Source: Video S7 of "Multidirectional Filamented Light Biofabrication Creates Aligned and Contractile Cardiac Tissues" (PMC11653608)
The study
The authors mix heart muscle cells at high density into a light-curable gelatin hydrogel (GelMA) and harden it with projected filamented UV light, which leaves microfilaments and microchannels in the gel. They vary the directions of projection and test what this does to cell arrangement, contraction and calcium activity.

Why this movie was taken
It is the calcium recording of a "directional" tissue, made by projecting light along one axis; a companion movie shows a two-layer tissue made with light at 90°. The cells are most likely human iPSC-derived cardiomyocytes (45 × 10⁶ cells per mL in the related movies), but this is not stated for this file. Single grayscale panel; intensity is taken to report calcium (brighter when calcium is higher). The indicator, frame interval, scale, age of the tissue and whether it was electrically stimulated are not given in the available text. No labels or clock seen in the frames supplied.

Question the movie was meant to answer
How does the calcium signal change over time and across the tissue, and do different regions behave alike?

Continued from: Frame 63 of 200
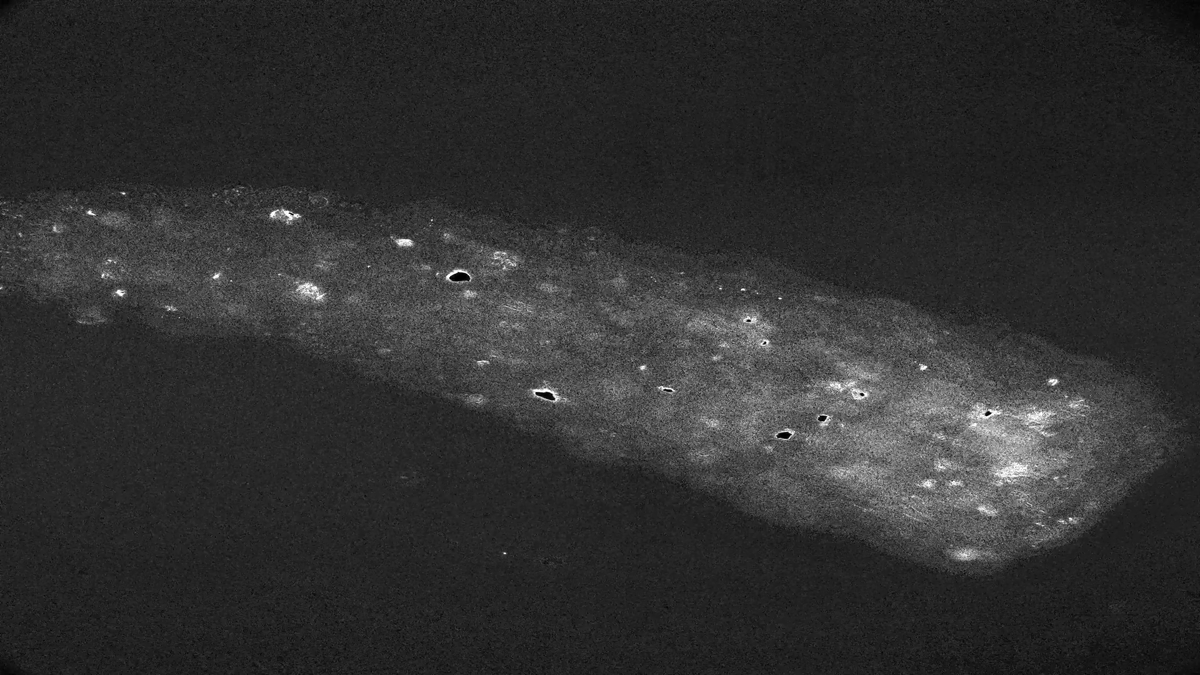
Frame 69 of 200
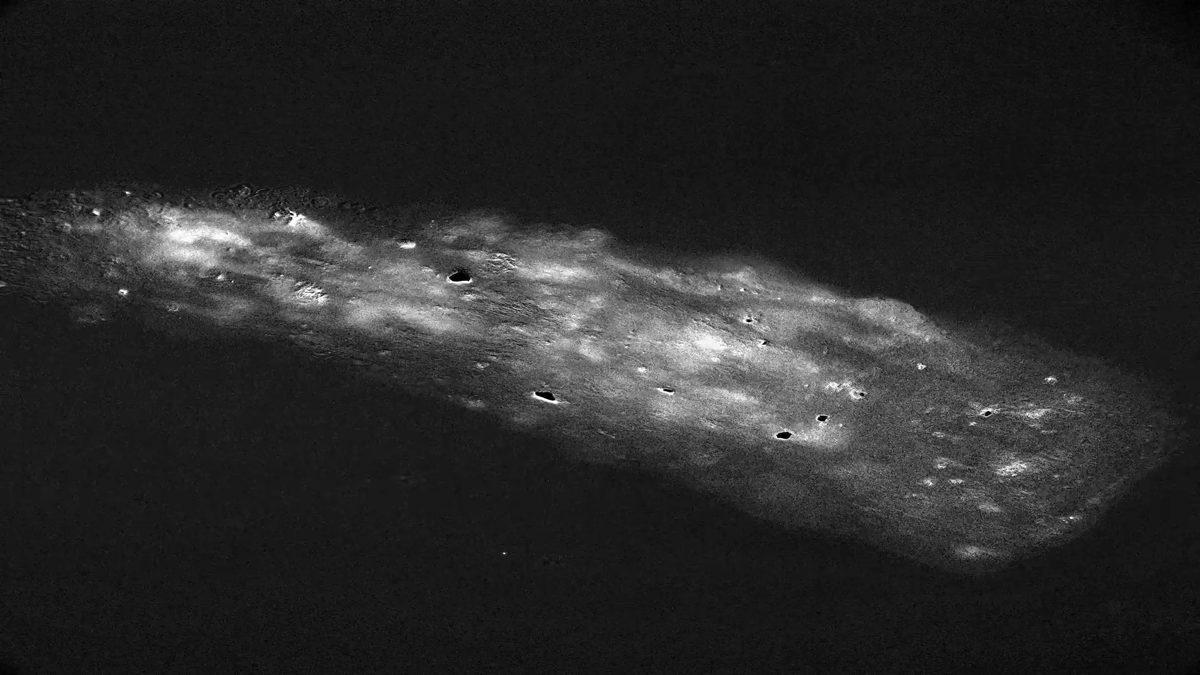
The core fires its fifth recorded beat, and this time the start of the upstroke is caught. At frame 68 cells between the two largest voids, toward the narrow end, gain calcium first; by 69 the core is bright from near the narrow end to the broad-end voids. Excitation thus probably spread both ways from mid-strip, or surfaced there from deeper tissue. Catching the earlier phase 16 frames after the last upstroke suggests a period slightly under 17. The margin is partly lit at 69, while its group near the broad end is still only rising.

The broad-end band had fired on schedule at 64. The stretch along the opposite margin fired at 65, again 14-15 frames after its last firing, and now three frames ahead of the core. It has gone from trailing to leading without shifting its own rhythm or the core's, so neither seems to drive the other; a local pacemaker with very weak coupling is the likeliest explanation.

The streak among the voids brightens at 68 with the mid-strip cells. In the earlier beats it led the core by one or two frames, so it too is slipping relative to the core and is unlikely to be its trigger.

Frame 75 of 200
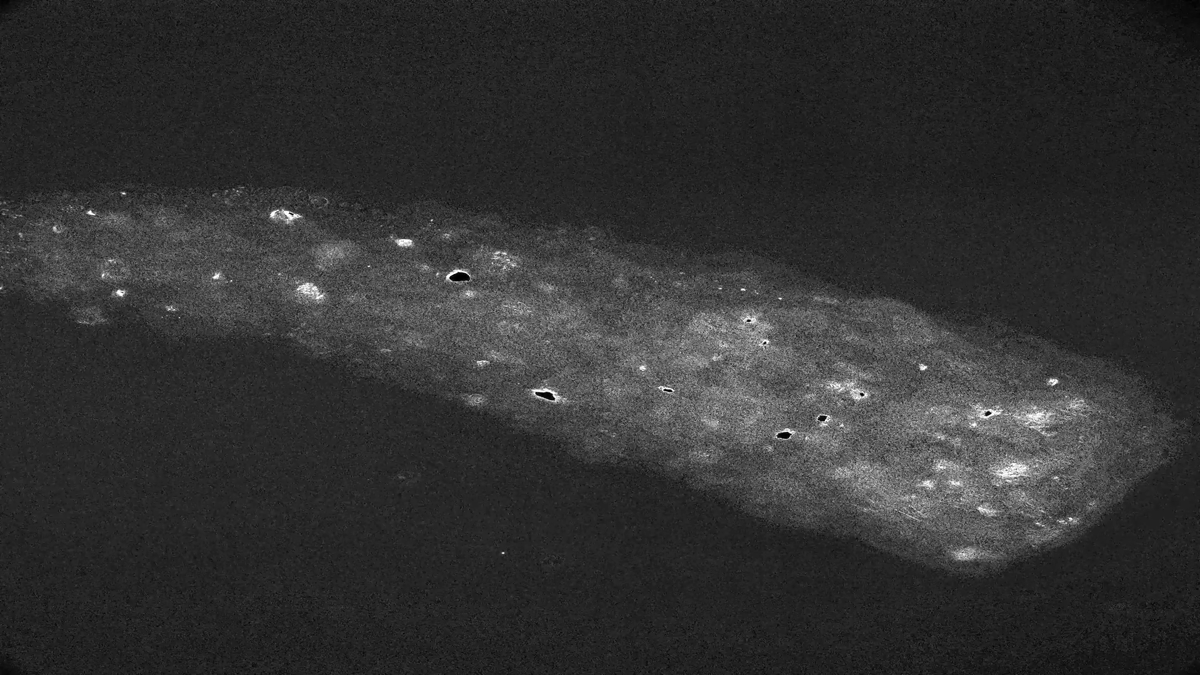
The core relaxes from its fifth beat while the late-firing margin takes its turn. At frame 70 the marginal group near the broad end flares, one frame after most of the core, along with a band just inside the margin and a patch in mid-core. The band and margin light as parallel strips along the axis with dimmer tissue between them, as expected if cells couple better along filaments than across them.

Calcium then falls in order. The narrow end loses half of its rise within about two frames of its peak, the margin fades from 72, and mid-core cells take three to four frames. Slower removal, probably by SERCA, longer action potentials or thicker tissue could each explain the slower core.

At 74 a small soft patch in the narrow end brightens by itself, as it did at 16 and 45. It skips core beats, so it probably fires on its own slow rhythm. By 75 most of the strip is close to resting calcium, but cells around the two small voids have begun to rise again, about 7 frames after the core began, against 5 earlier. These cells are a late-firing group, distinct from the slowly clearing core beside them.

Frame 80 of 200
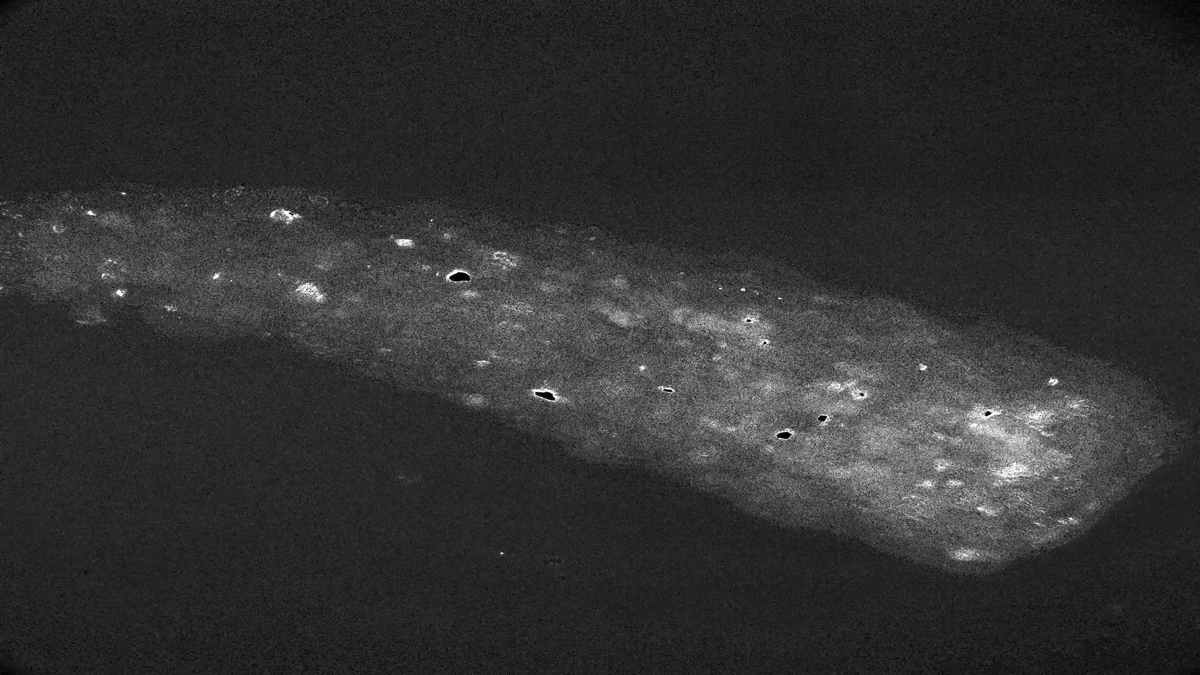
The late-firing cells take their turn again, and their spacing behind the core has changed. Patches among the broad-end voids gain calcium together at frame 76, 8 frames after the core began at 68; in the first beats they followed by 4. At 77 a streak beside the large void nearer the narrow end lights; at 78 the mid-strip chain follows, 10 frames after the core against 7-8 before, and by 79 its brightest part has shifted to cells by the two small voids. At 80 cells near the broad tip gain calcium, and the stretch along the opposite margin begins its next firing, 15 frames after the last.

The order streak, chain, small voids resembles slow conduction along an axial row. But the gaps between groups keep changing, so separate weakly coupled groups now seem likelier than a relay. Growing delays in the patches and chain could mean slowing conduction through weak junctions or local rhythms slightly slower than the core. The opposite-margin stretch runs faster than the core, which slowing conduction cannot produce, so at least that region must pace itself.

The narrow end stays quiet.

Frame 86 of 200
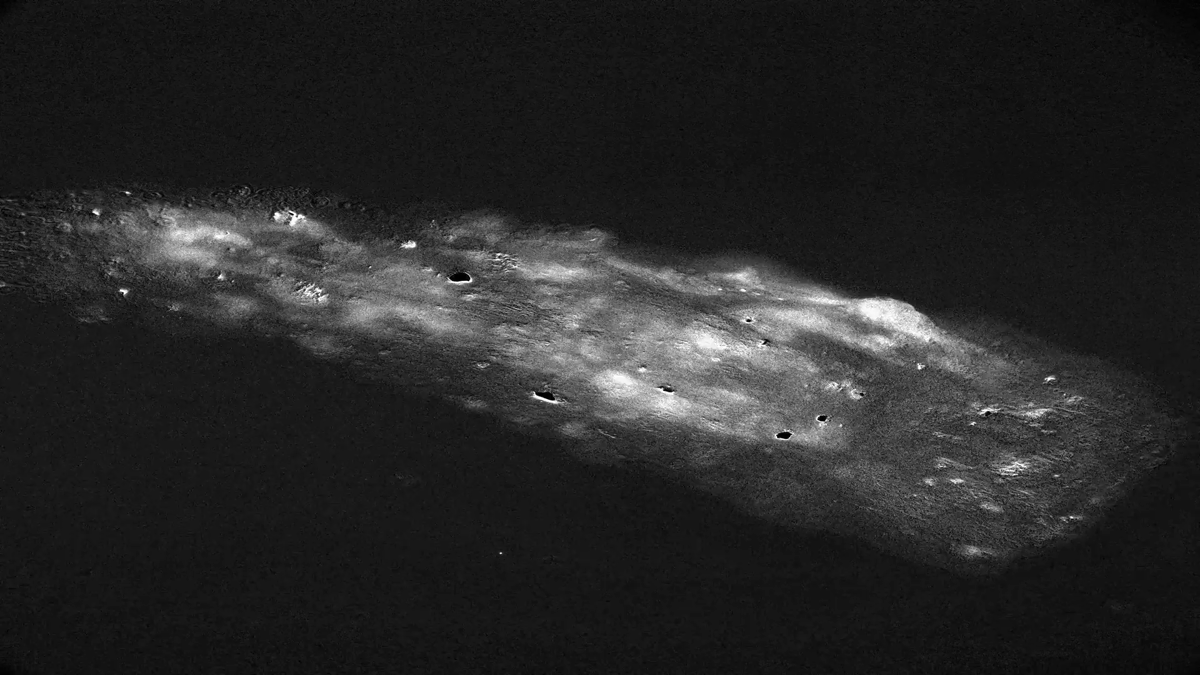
The core fires its sixth recorded beat, and the upstroke is caught partway through. At frame 85 an uneven axial tract from near the narrow end to mid-strip is brightest, the cells toward the broad-end voids are only partly raised, and the margins are still low. By 86 the wider core and the margin with its late group are bright. Excitation thus probably runs first along well-coupled axial tracts, then spreads sideways and toward the broad end, though deeper tissue could be leading. The upstroke was first seen 17 frames after the start at 68.

A faint rise around the large mid-strip void at 84 is probably not the core starting. These cells also rose at 20, 37, 53 and 68, about every 16 frames, moving from after the core to one frame before it, so they are another local group with a slightly faster rhythm.

The broad-end band had fired at 81, about 13 frames after the core, and faded by 84, with the opposite-margin stretch firing at 80-81. The streak among the voids brightens only with the core at 86, so it is not a required trigger. Axial texture sharpens at 86, probably as the cells contract, while the broad end has not yet joined.

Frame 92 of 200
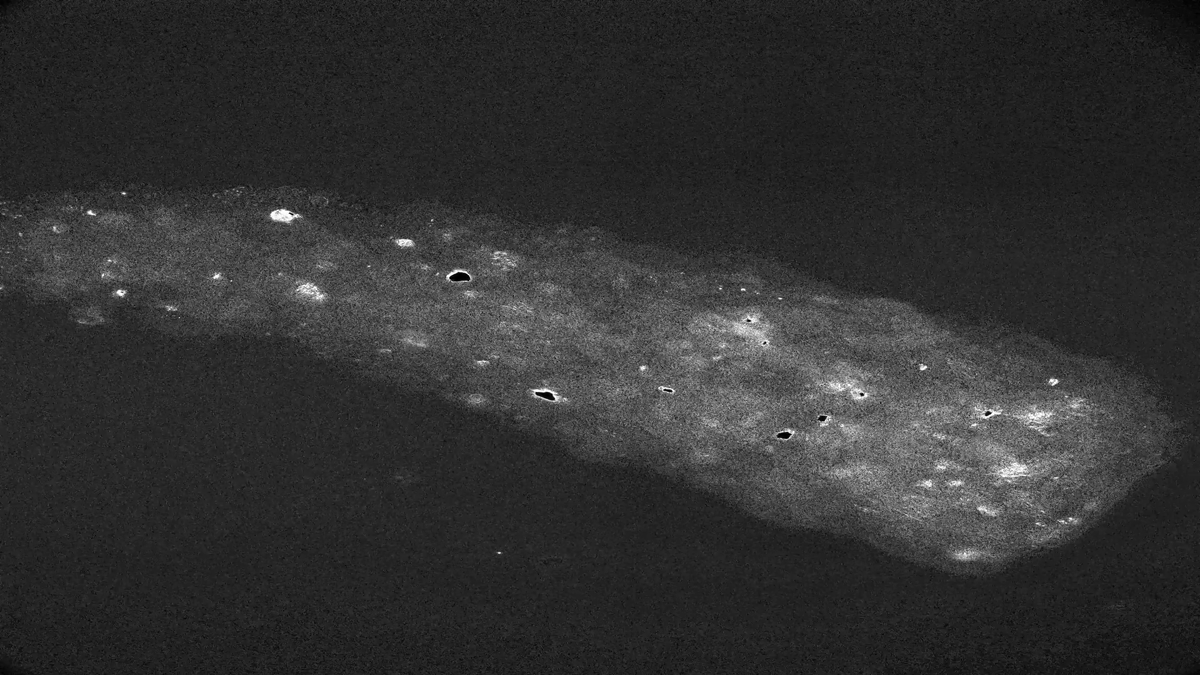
The core clears calcium from its sixth beat, and the late groups begin again. The narrow end empties first, by about 88 to 89. The late marginal group stays bright through 88 and is nearly spent by 90, while mid-core cells hold calcium longest. The axial texture fades by 88, when calcium is still raised in much of the core and margin, so it probably reflects the moving phase of contraction more than calcium itself.

At 91 the cells around the two small voids begin to rise, and by 92 they stand out, about 7 frames after the core began firing; a small spot beside a broad-end void brightens with them. The main patches among the broad-end voids, which fired 8 frames after the core in the last beat and 4 in the first, have not yet fired. The small-void cells keep a nearly steady place behind the core while the patches fall farther back, so the two are not one relay, and separately timed groups remain the better explanation.

The empty background brightens as the core dims, so display rescaling probably exaggerates the broad end's apparent diffuse gain. The compact patches outpace this change and remain credible.

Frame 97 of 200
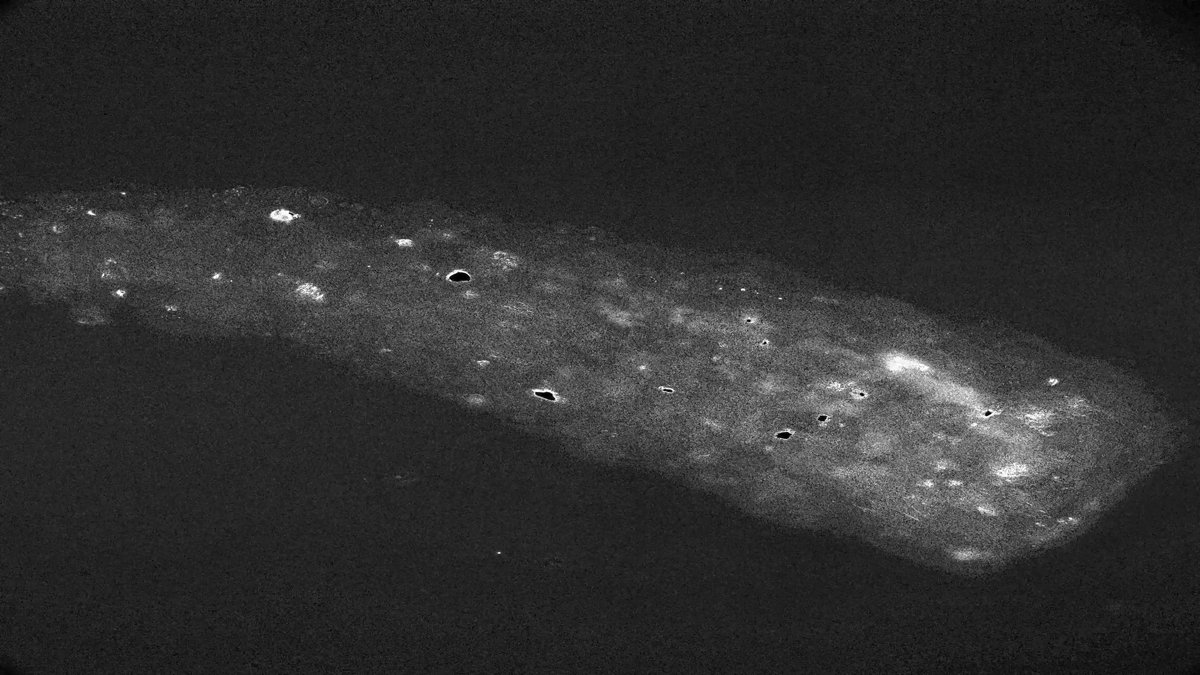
The late groups fire again, and they are drifting against the core in both directions. The core first fired at frame 85. The streak beside the large void nearer the narrow end lights at 93, 8 frames later; early on it followed by 10 or 11. Patches among the broad-end voids light at 94, 9 frames after the core against 4 at first, and the mid-strip chain at 95, 10 frames against 7-8. Slowing conduction could lengthen delays but could not also shorten one, so weakly coupled groups with slightly faster or slower rhythms of their own now look likelier. The streak's changing order with the chain also rules against a fixed relay between them.

The opposite-margin stretch fires at 94 as well, 14 frames after it began firing at 80. It coincides with the patches this time, but was 4 frames behind them in the last beat, so the match is probably chance.

Cells near the broad tip brighten at 96, and the broad-end band at 97, 12 frames behind the core as in most beats. The band's link to the core is therefore the firmest of the late groups. It lights along its length within one frame, supporting strong internal coupling, while the narrow end stays quiet.

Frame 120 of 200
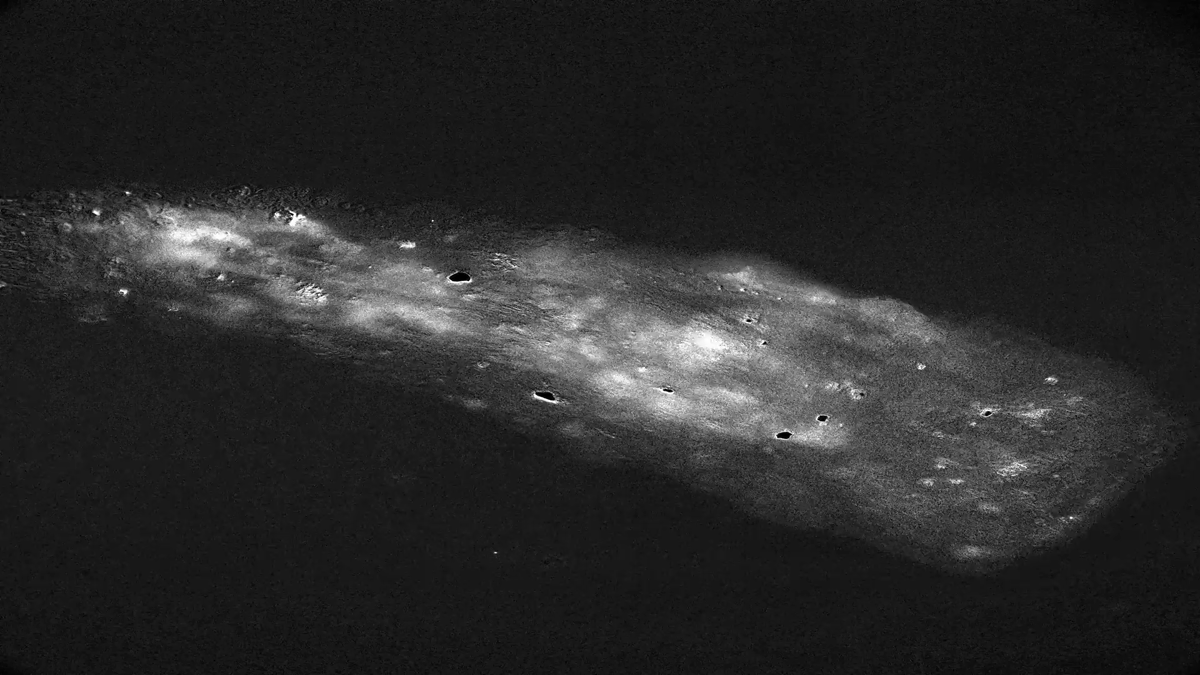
The strip completes its seventh recorded beat and starts an eighth, with upstrokes first seen at frames 102 and 119, so the core's period stays close to 17 frames. The core and marginal group are bright at 103. At 120 the core is bright again, but the group is only weakly raised while the margin nearer mid-strip is brighter. This probably catches an earlier phase, and fits excitation travelling along the margin to the group.

The narrow end again clears first, by 107. Cells around the two small voids gain calcium afresh at about 108. The stretch along the opposite margin fires at 109, still about 15 frames after its last firing, and lights along its axis within about a frame, so it is well coupled within itself while ignoring the core.

The patches among the broad-end voids light at 112, the mid-strip chain at 113 and the broad-end band at 114. The band keeps its 12 frames behind the core, while the patches have slipped from 4 frames to 10 and the chain from 7-8 to 11, so they have nearly caught up with the band. That favours weakly coupled, self-beating cells with rhythms slightly slower than the core's. My earlier view that the chain was locked to the core looks wrong.

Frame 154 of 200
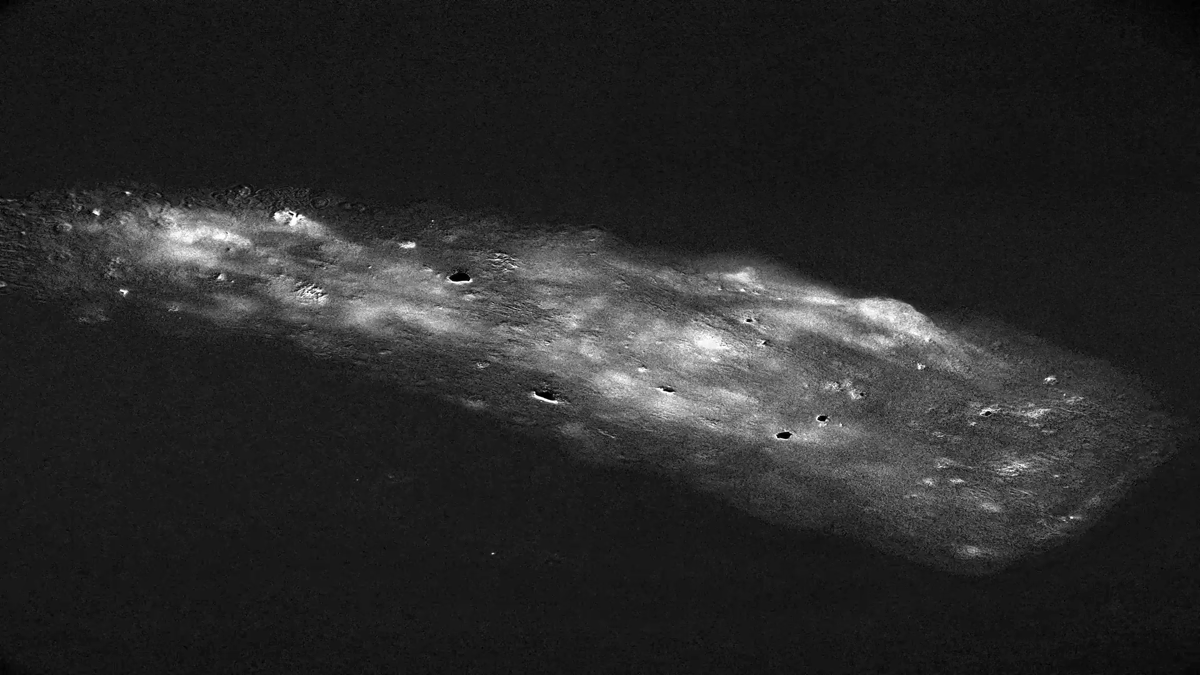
The tissue keeps its core rhythm: upstrokes are first seen at frames 136 and 153, so the period is still about 17 frames. The marginal group fires at 121, 137 and 154, one or two frames after the core begins, so the weak group at 120 was probably just an earlier phase of the upstroke. The narrow end empties first each time, and the cells around the two small voids fire late, at 126 and 143, a steady 7 frames after the core.

The patches, chain and broad-end band now fire almost together, at 130-131 and again at 147. Patches and chain are 11 frames behind the core in both beats, and the chain has stayed there for three, so its slip has slowed or stopped. Weak coupling that pulls neighbouring rhythms together could do this.

Other groups keep drifting. The patch near the broad tip fires at 129 and 144, 10 and then 8 frames after the core, having followed by 12 or more early on. The streak among the voids, once just ahead of the core, now follows it by 3 frames. The opposite-margin stretch fires at 124, 139 and 153, still about every 15 frames, and at 153 it happens to coincide with the core without changing either rhythm.

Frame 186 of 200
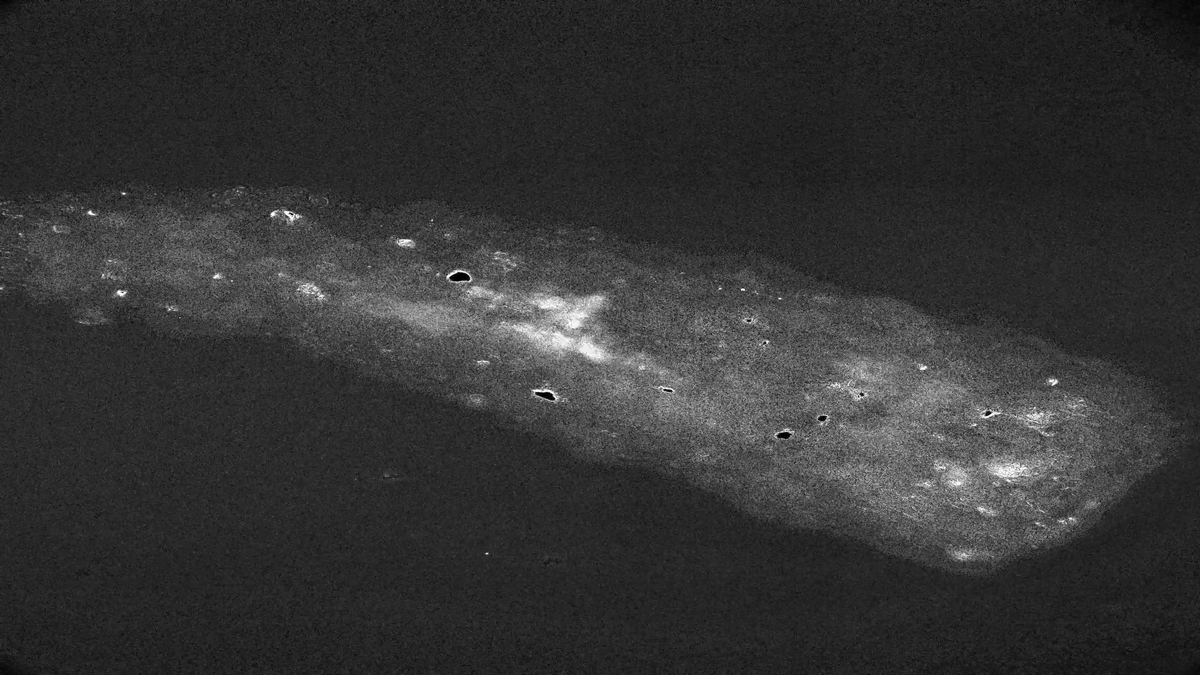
The tissue begins its twelfth recorded beat, again caught at its start: at frame 186 a forked axial cluster between the two largest voids is bright, a softer tract reaches from it toward the narrow end, and most of the core is still low. At 68 the same site led. A repeated focus suggests a local pacemaker or a fixed breakthrough from deeper tissue, with excitation then spreading along the axis. The seven cycles between these onsets average just under 17 frames.

Around this steady core the late groups have been reshuffled. In the preceding beat the core fires at 170 and the marginal group at 172. The patch near the broad tip fires at 175, only 5 frames after the core, against 12 or more early on. Cells around the small voids follow at 177, the mid-strip chain at 180, the band at 181 and the patches among the broad-end voids at 182. Those patches now come 12 frames after the core and two after the chain; in the first beats they came 4 frames after the core and led the chain. The opposite-margin stretch fires at 168 and 182, still every 14-15 frames. Some groups run ahead while others fall back, as expected of local pacemakers only weakly tied to the core.

